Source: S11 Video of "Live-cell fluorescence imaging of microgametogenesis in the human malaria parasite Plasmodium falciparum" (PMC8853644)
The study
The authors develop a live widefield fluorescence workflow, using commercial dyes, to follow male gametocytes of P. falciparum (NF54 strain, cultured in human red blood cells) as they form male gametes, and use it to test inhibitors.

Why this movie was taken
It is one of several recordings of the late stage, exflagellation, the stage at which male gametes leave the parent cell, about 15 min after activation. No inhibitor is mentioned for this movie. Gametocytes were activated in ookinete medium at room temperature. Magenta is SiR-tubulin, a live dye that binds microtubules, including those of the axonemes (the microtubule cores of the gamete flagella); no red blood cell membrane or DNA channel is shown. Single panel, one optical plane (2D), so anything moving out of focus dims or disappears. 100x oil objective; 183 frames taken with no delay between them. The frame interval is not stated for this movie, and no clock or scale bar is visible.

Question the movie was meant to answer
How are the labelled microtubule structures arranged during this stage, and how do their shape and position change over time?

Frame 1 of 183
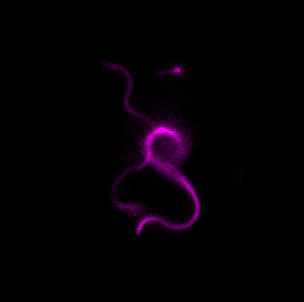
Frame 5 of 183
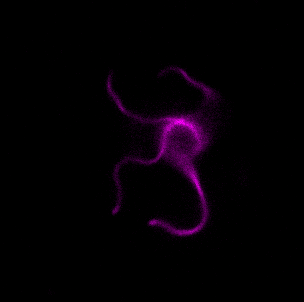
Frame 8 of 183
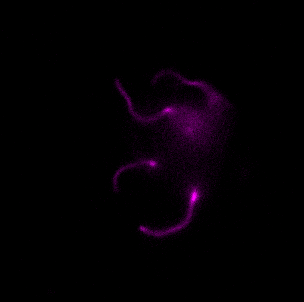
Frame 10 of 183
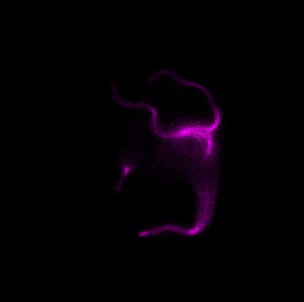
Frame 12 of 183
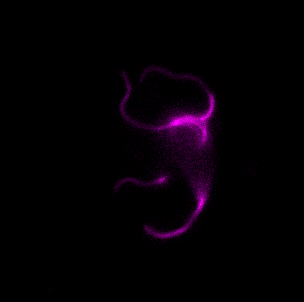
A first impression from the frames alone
One flagellum drops out of focus at nearly the same place each time, as if a distal segment is stuck down with a fixed lift-off point. Seen: whenever the inner part of this flagellum disappears, a short outer stub with a bright inner end remains. In frames 1, 37, 79, 84 and 89 the bright end sits at almost the same place, although the body has rocked, shifted and changed orientation in between. Later frames show the same distal stretch sharp while the inner half is blurred (105, 177). Inference: a free or tip-only tethered flagellum should cross the plane at varying points. A repeated crossing point suggests that a finite distal segment adheres to glass or to an unlabelled red cell, and that the axoneme peels up from there. Known from other work: P. falciparum gametes can bind red cells. This would turn beating into body rocking around a pivot instead of escape.

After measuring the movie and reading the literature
Malaria flagellum returns to one spot, not glued
One flagellum of a malaria male cell left focus near the same spot in four of four early episodes, but its outer part also slid and shifted sideways, so it was not stuck down along a fixed length; what, if anything, held it cannot be told from this movie.

Male malaria gametes leave their parent cell as beating flagella. Here only microtubules are visible, in one focal plane. The first reader saw the upper right flagellum repeatedly reduced to a stub with a bright inner end in one place, and inferred that a fixed outer length is stuck down.

The repeat is real, within limits. Before frame 95 the inner half vanishes in four episodes, and in four of four the bright end comes within 5 px of one spot, in 26 of 31 frames. This is stronger than a chance impression, though 19 of those frames are one continuous stretch. In frames 77-91 the end stays still while the body marker moves. In two later drop-outs it misses the spot (0 of 6 frames).

The fixed segment does not follow. Within episodes the boundary between sharp and blurred slides along the flagellum before reaching the spot. The stub, measured from the visible tip, is 28, 38, 50 and 24 px long in the four episodes; tip defocus may account for some of this. Most tellingly, the outer part moves: its tip lies in different places in frames 5-33, 55-75 and 76-93, and at 75-78 its path shifts sideways by 8 px while two other flagella hardly change. A length glued down throughout should not do that.

What holds it, if anything does, is untested. No red cell channel or z-stack exists for this cell. I expected its tip to be unusually confined; over frames 5-93 it is not, although in 77-93 it is the stillest of the four. The path varies least near the spot, which shape alone or a contact could produce. After frame 94 all motion dies down, as the paper says happens with loss of viability, so later stillness tells us nothing.

I favour a loose or intermittent constraint seen through a thin focal plane, at about 55%, with bending over an unseen edge as a sub-case and no attachment at all still open. A red cell is the likeliest anchor by analogy only: S15 and Fig 3B show axonemes lying on one, and the legend says emerging gametes adhere to erythrocytes. Binding of P. falciparum male gametes to red cells is established, and depends on P230p.

Only S10 of five other movies could be measured, roughly, and its bright end wanders. What is left as new is small: one flagellum, one cell, one recurring spot. A red cell dye with fast z-stacks would settle it.

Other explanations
(a) Finite outer segment stuck throughout frames 1-93 with a fixed lift-off (first reader). For: 4 of 4 episodes return to one spot; very still in 77-93. Against: boundary slides, visible stub length varies twofold, outer path moves sideways 8 px, tip position differs between periods. About 8%. (b) Spot fixed in space but not on the flagellum, e.g. bending over the edge of an unseen red cell. For: same spot with different visible stub lengths (28, 38, 50, 24 px). Against: in frames 55-75 the flagellum runs about 9 px inside the spot; tip defocus could fake the length change. About 15%; a sub-case of loose constraint. (c) Stick-slip: held, released at 75-76, re-held. For: local shift with two other flagella nearly unchanged (0.02). Against: one event; lower-left flagellum changed too (0.58), body 0.14, and the 0.73 includes defocus. About 7%. (d) No attachment: shape, drag and focus only. For: tip not more confined than the others over 5-93. Against: stillest in 77-93 while the body marker moves. About 15%. (e) Stage drift or splice as cause of the shift: not favoured, since two flagella stay put; formal drift check uninformative.

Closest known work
Nearest opened: PMC6175877 (passages): P. falciparum male gametes attach to uninfected red cells, >90% of wild-type exflagellating males form centres against <5% without P230p. Same: attachment during exflagellation. Differs: whole-cell brightfield, no mapping along the flagellum. PMC8853644 (opened): same experiment, states adhesion, no lift-off analysis. PMC4150949, PMC2944832 (passages): P. berghei beating during release and free swimming, no anchoring. PMC13196769 (abstract only): gametes lacking Pfs230 cannot bind red cells. Left as new: only that one flagellum in one movie returned to one spot in 4 of 4 early drop-outs, cause untested.

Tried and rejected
Fixed segment: rejected by tracing at three thresholds. Tip more confined than other flagella: not borne out over 5-93. Narrow node as proof against an anchor: dropped, it fits both. Image-change value at 75-76 as pure movement: dropped, contains defocus; path radius used instead. Lift-off against body centroid: weak (0.43-0.50 with x) and contaminated by body defocus, not used. S10 tip tracking: unreliable. Background-blob drift check: uninformative.

